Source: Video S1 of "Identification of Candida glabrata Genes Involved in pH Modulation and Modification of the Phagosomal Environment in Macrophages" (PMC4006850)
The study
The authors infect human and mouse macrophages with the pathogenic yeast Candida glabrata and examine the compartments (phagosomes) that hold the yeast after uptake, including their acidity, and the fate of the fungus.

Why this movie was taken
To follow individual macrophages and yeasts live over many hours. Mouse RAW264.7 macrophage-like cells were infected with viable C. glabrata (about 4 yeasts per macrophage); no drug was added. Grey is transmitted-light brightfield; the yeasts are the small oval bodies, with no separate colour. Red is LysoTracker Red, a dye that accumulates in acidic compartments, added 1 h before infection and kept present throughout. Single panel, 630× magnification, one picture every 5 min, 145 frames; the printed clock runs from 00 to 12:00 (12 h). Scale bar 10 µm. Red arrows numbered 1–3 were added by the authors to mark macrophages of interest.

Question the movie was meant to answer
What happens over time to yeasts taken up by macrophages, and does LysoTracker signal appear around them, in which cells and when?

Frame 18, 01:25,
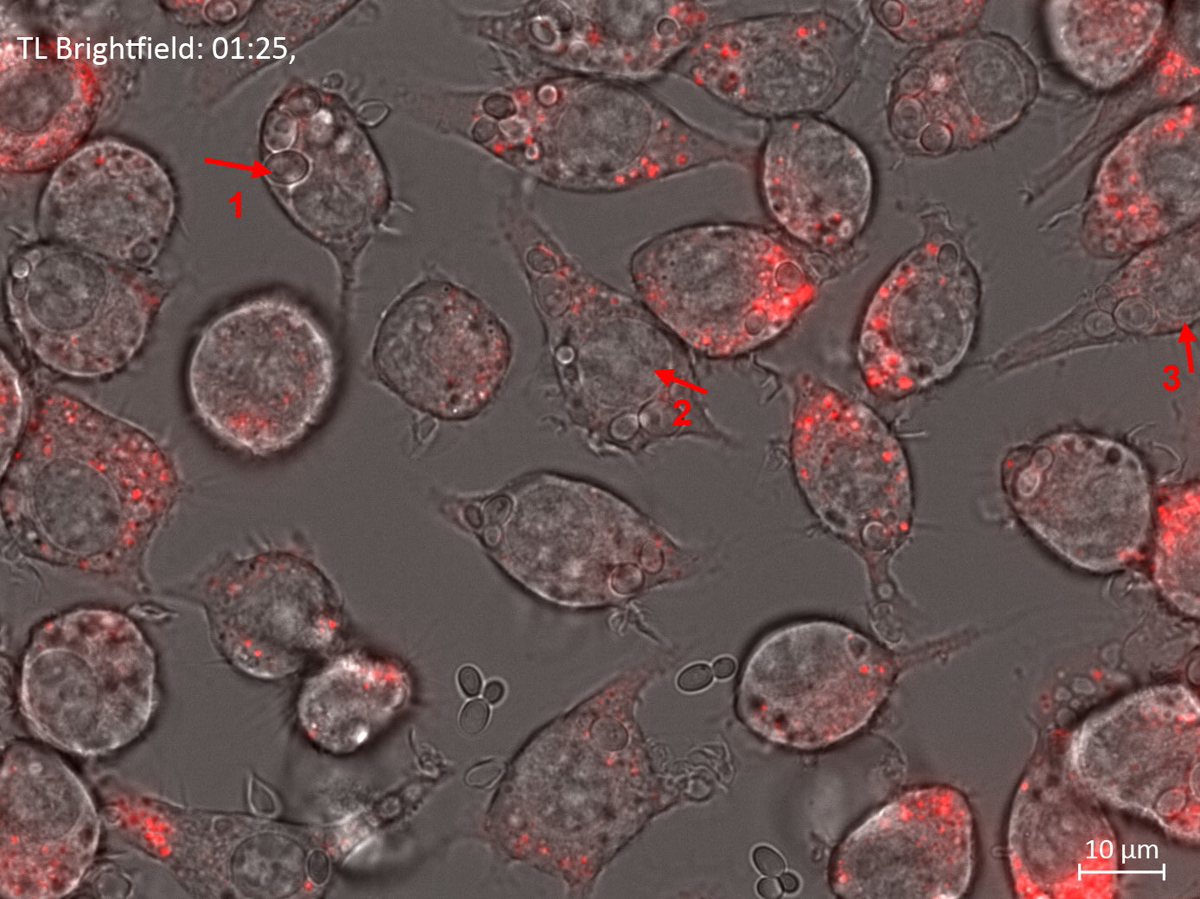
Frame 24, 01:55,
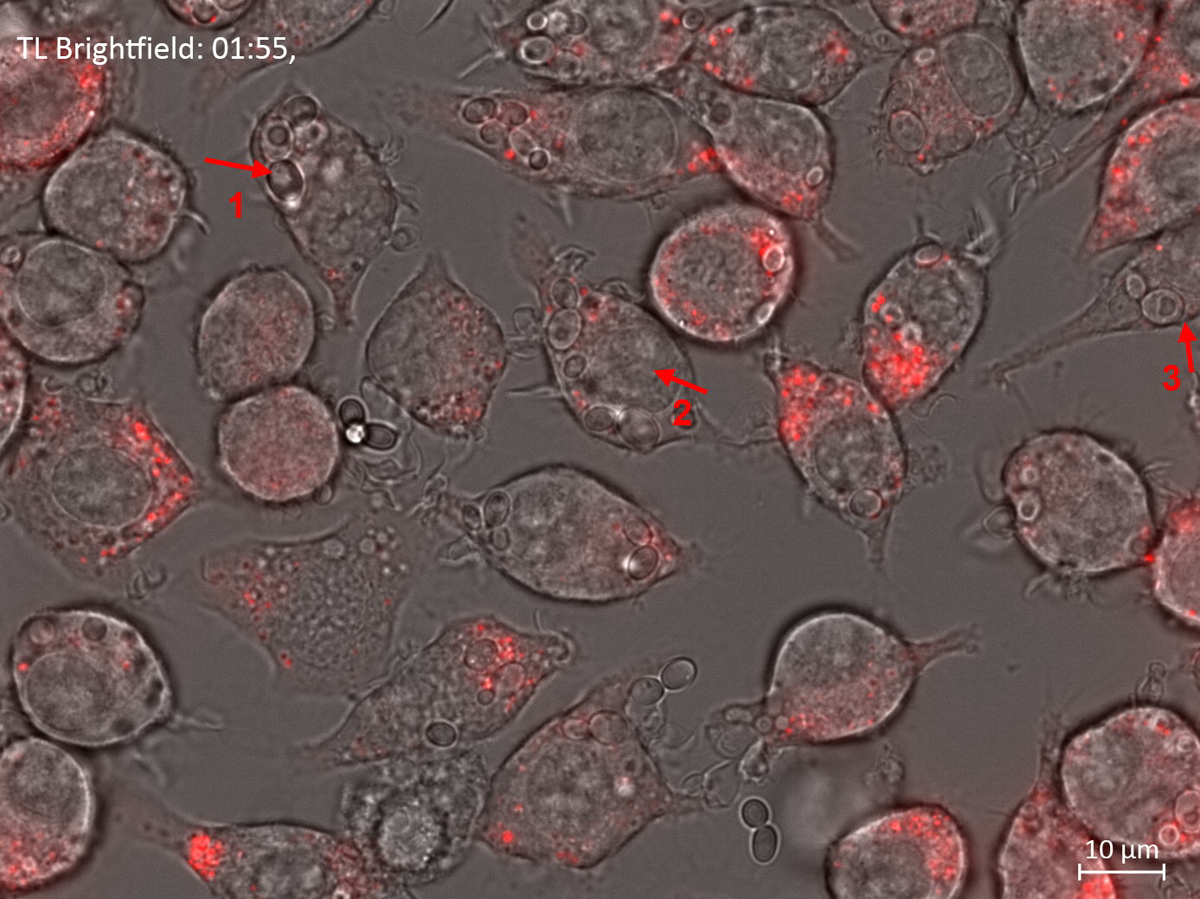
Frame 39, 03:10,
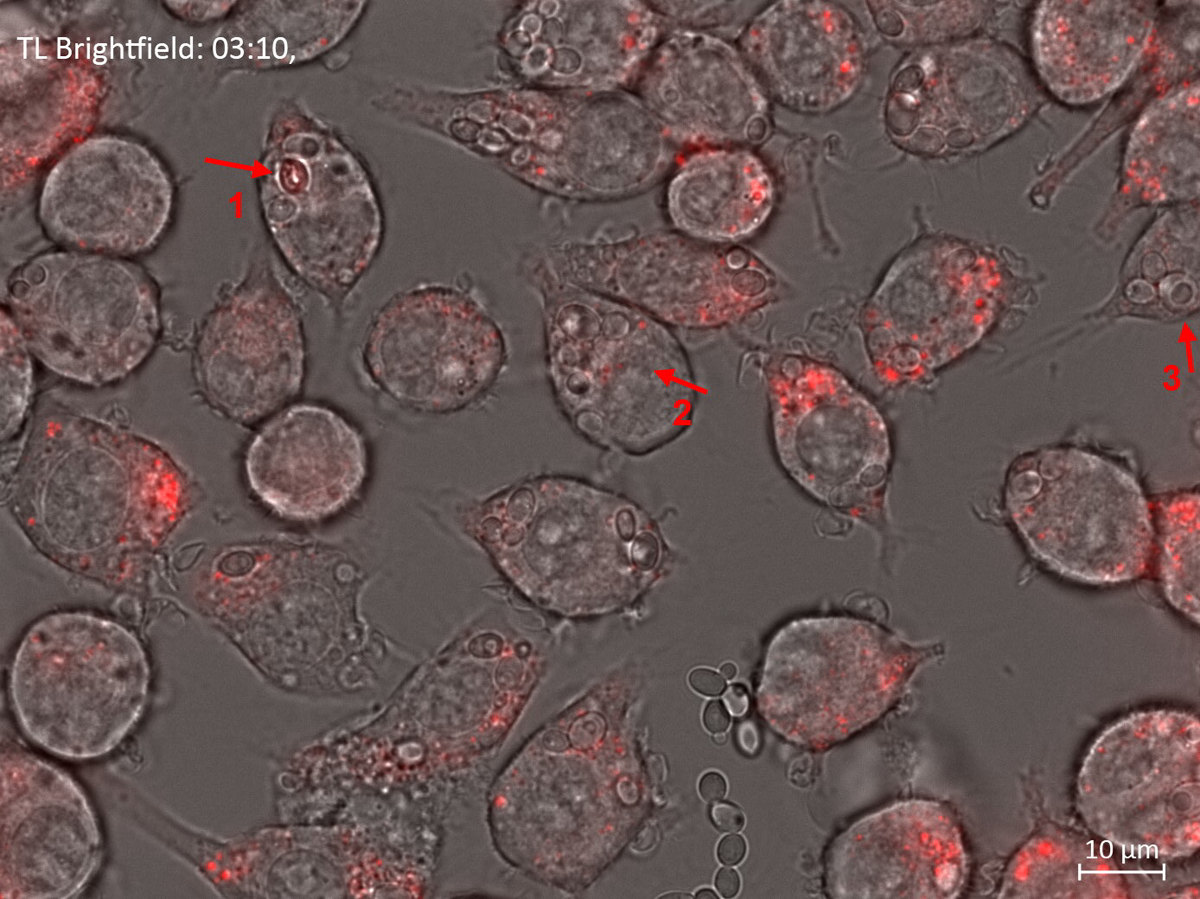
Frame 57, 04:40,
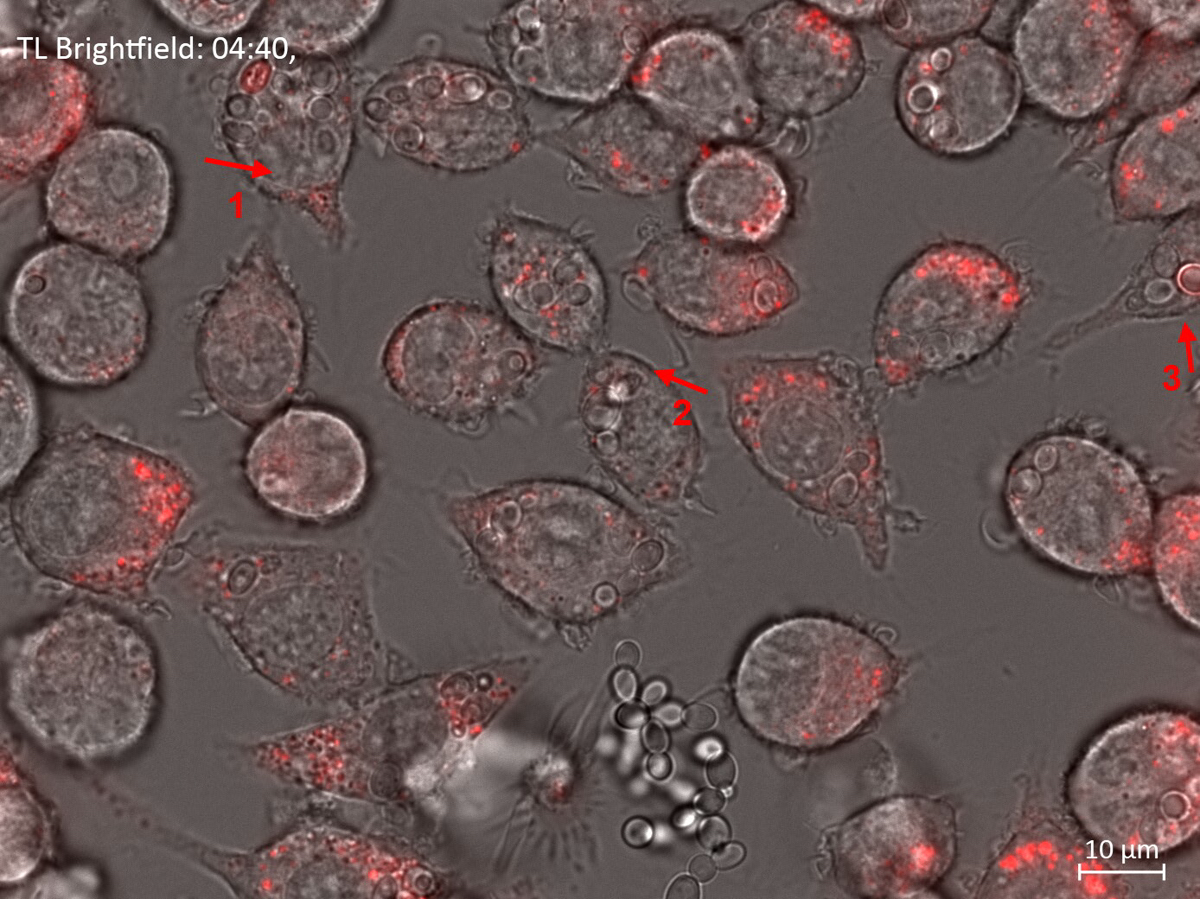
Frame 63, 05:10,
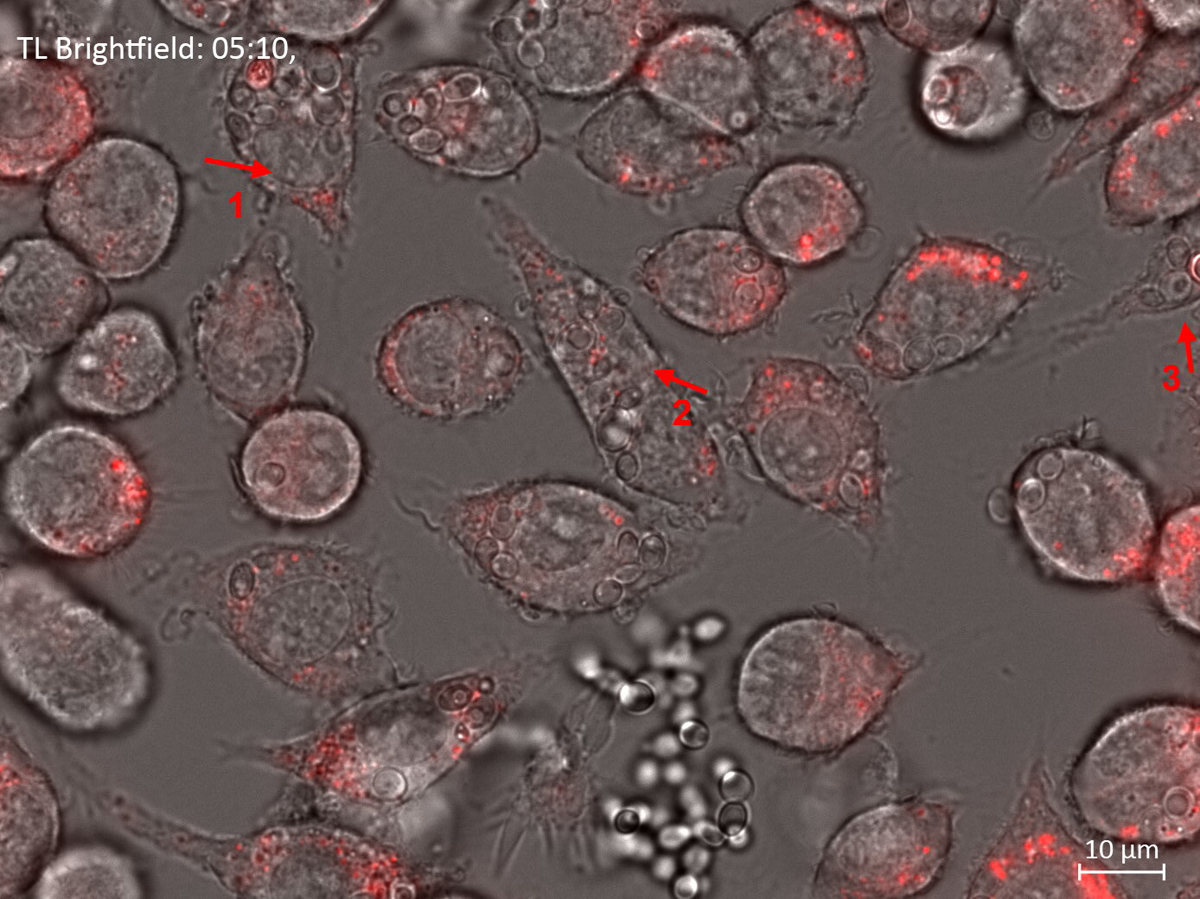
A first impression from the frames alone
Many unstained engulfed yeasts hardly multiply for hours, so lack of acidification does not guarantee growth. In the close-ups several hosts hold about two or three yeasts for many hours: the cell below macrophage 3 shows about two from 01:25 to 06:10, and the two macrophages left of macrophage 3 still show only a few at 12:00. Their yeasts have no lasting LysoTracker rim. Meanwhile free yeasts grow from single pairs into a multilayered cluster, and macrophages 1 and 2 become packed. The simple split of acidified and dying versus unacidified and replicating therefore misses a third group that is unacidified but restrained. Nutrient or metal limitation, oxidants, or a quiescent yeast state could explain it (inference). Single-plane imaging may hide yeasts.

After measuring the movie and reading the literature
Engulfed yeasts often divide slowly without acidification
In about half of the ten infected macrophages counted, engulfed yeasts with no clear lasting acid-dye stain added only one or two cells over 5 to 10 hours while free yeasts nearby doubled in about an hour; published counts already give engulfed yeast a similarly slow average growth.

The first reader proposed that several macrophages hold a few unstained yeasts that barely multiply: a third fate beside 'acidified and dying' and 'unacidified and replicating'.

What could not be tested comes first. There is no z-stack, viability dye or division label, so hidden, dead or arrested yeasts cannot be told apart. Counts are by hand and not blind. A same-time-window comparison did not give two clean groups.

Slow growth is nonetheless visible in 5 of 10 hosts counted. The cell below macrophage 3 keeps a mother and smaller daughter from 01:15 to 06:15, then detaches. The lower cell left of macrophage 3 goes from one yeast to three and stops. The upper one goes from about three to five, a central host from five to about seven, and a host right of macrophage 2 from two to three or four. Free yeasts beside them double in about 1 h.

Three hosts are faster: macrophages 1 and 3, and a lower-left host where one yeast becomes about four. Macrophage 2 is intermediate and looks packed largely because it started with five or more. One host divides itself and cannot be scored. In the common window the lower left host is as fast as macrophage 2, and only macrophage 1 separates from the central host. This favours a spread of rates over a separate class.

The 'unstained' part is less firm. In the three hosts measured, 24 of 26 samples read 12-37 inside, but seven stained samples read 28-70, so they overlap; 4 of 15 rims in one host were bright beside lysosomes, and red fades over time. Strong acidification is unlikely for most; weak acidification is not excluded.

The idea that lack of acidification does not guarantee growth is supported but ordinary. The source caption says most unstained yeasts replicate and omits the slow ones, yet its Discussion notes that poorly surviving mutants still block acidification. An earlier paper shows the same with a protease mutant and reports 5-7-fold growth in 24 h, or 8.5-10 h per doubling, near the slow hosts here. Dye tracking found yeasts undivided for 16-18 h in primary macrophages. Stress-linked non-proliferation is known under drug, though untreated engulfed yeasts expanded in that study.

What remains is why neighbouring hosts may differ. The movie does not test any cause, and one separated pair is thin evidence. Z-stacks with a division label and viability dye would settle it.

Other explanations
1) Yeasts hidden out of plane: about 12% as main cause. For: outlines drop in and out. Against: mothers stay visible for hours, and rises are seen in macrophages 1, 3 and G under the same optics. Needs a z-stack; cannot be run.
2) A discrete quiescent or persister class: about 10%. For: C, late B. Against: B, E and G bud; no gap between rates. Needs a division label; cannot be run.
3) Dead or dying yeasts: about 8% as main cause, plausible for single cells. For: bright, granular yeasts late in B, C and E. Against: earlier budding in B and E. Needs a viability dye; cannot be run.
4) Weak acidification missed: bears on 'unstained', not on 'slow'. For: stained and unstained readings overlap at 28-37, 4 of 15 rims in A are bright, red fades. Against: macrophage 2's stained yeast stays detectable to the end. Not excluded.
5) Starting load makes hosts look packed: true for macrophage 2 (5 or more at 01:00); not for macrophages 1, 3 and G, which start with 1-3.

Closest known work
Nearest: PMC3420920 (opened, passages). THP-1 cells; 5-7-fold in 24 h; 1-2 to 6-10 yeasts per macrophage; live yeasts LysoTracker-negative; a protease mutant that loses viability also stays LysoTracker-negative. Same: slow growth without acidification, and non-acidification not ensuring success. Differs: bulk or fixed time points, human cells. What is left as new: per-host time courses in one live field, 10 hosts only.
PMC5964189 (opened, passages): yeasts undivided for 16-18 h in primary macrophages, divide under a Syk inhibitor. Differs: primary cells; per-yeast acidity not seen in the passages.
PMC9981703 (opened, passages and one section): non-proliferation linked to oxidative and nutrient stress, not low pH; but it was measured under drug, and untreated engulfed yeasts expanded dramatically, which speaks against general arrest.
PMC12977481 (opened, passages): slow fungus-driven exit, mixed petite and grande populations.
PMC3060170 (abstract opening only): iron needed to survive macrophage killing.

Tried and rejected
Repeated or spliced frames: none, consecutive differences all 14-20. C as one continuous case to 12:00: rejected, the infected cell lifts off about 06:20. Packed versus sparse as growth versus no growth: rejected for macrophage 2 (starting load). D as a slow host: rejected, host division and clipped crop. A clean slow/fast split: rejected after the common-window test, where B looks fast. Red inside-disc reading as a clean classifier: rejected, stained and unstained overlap at 28-37 and the authors' arrows lie near some stained yeasts. Second look at macrophages 1, 2 and centre gave similar counts but was not blind.

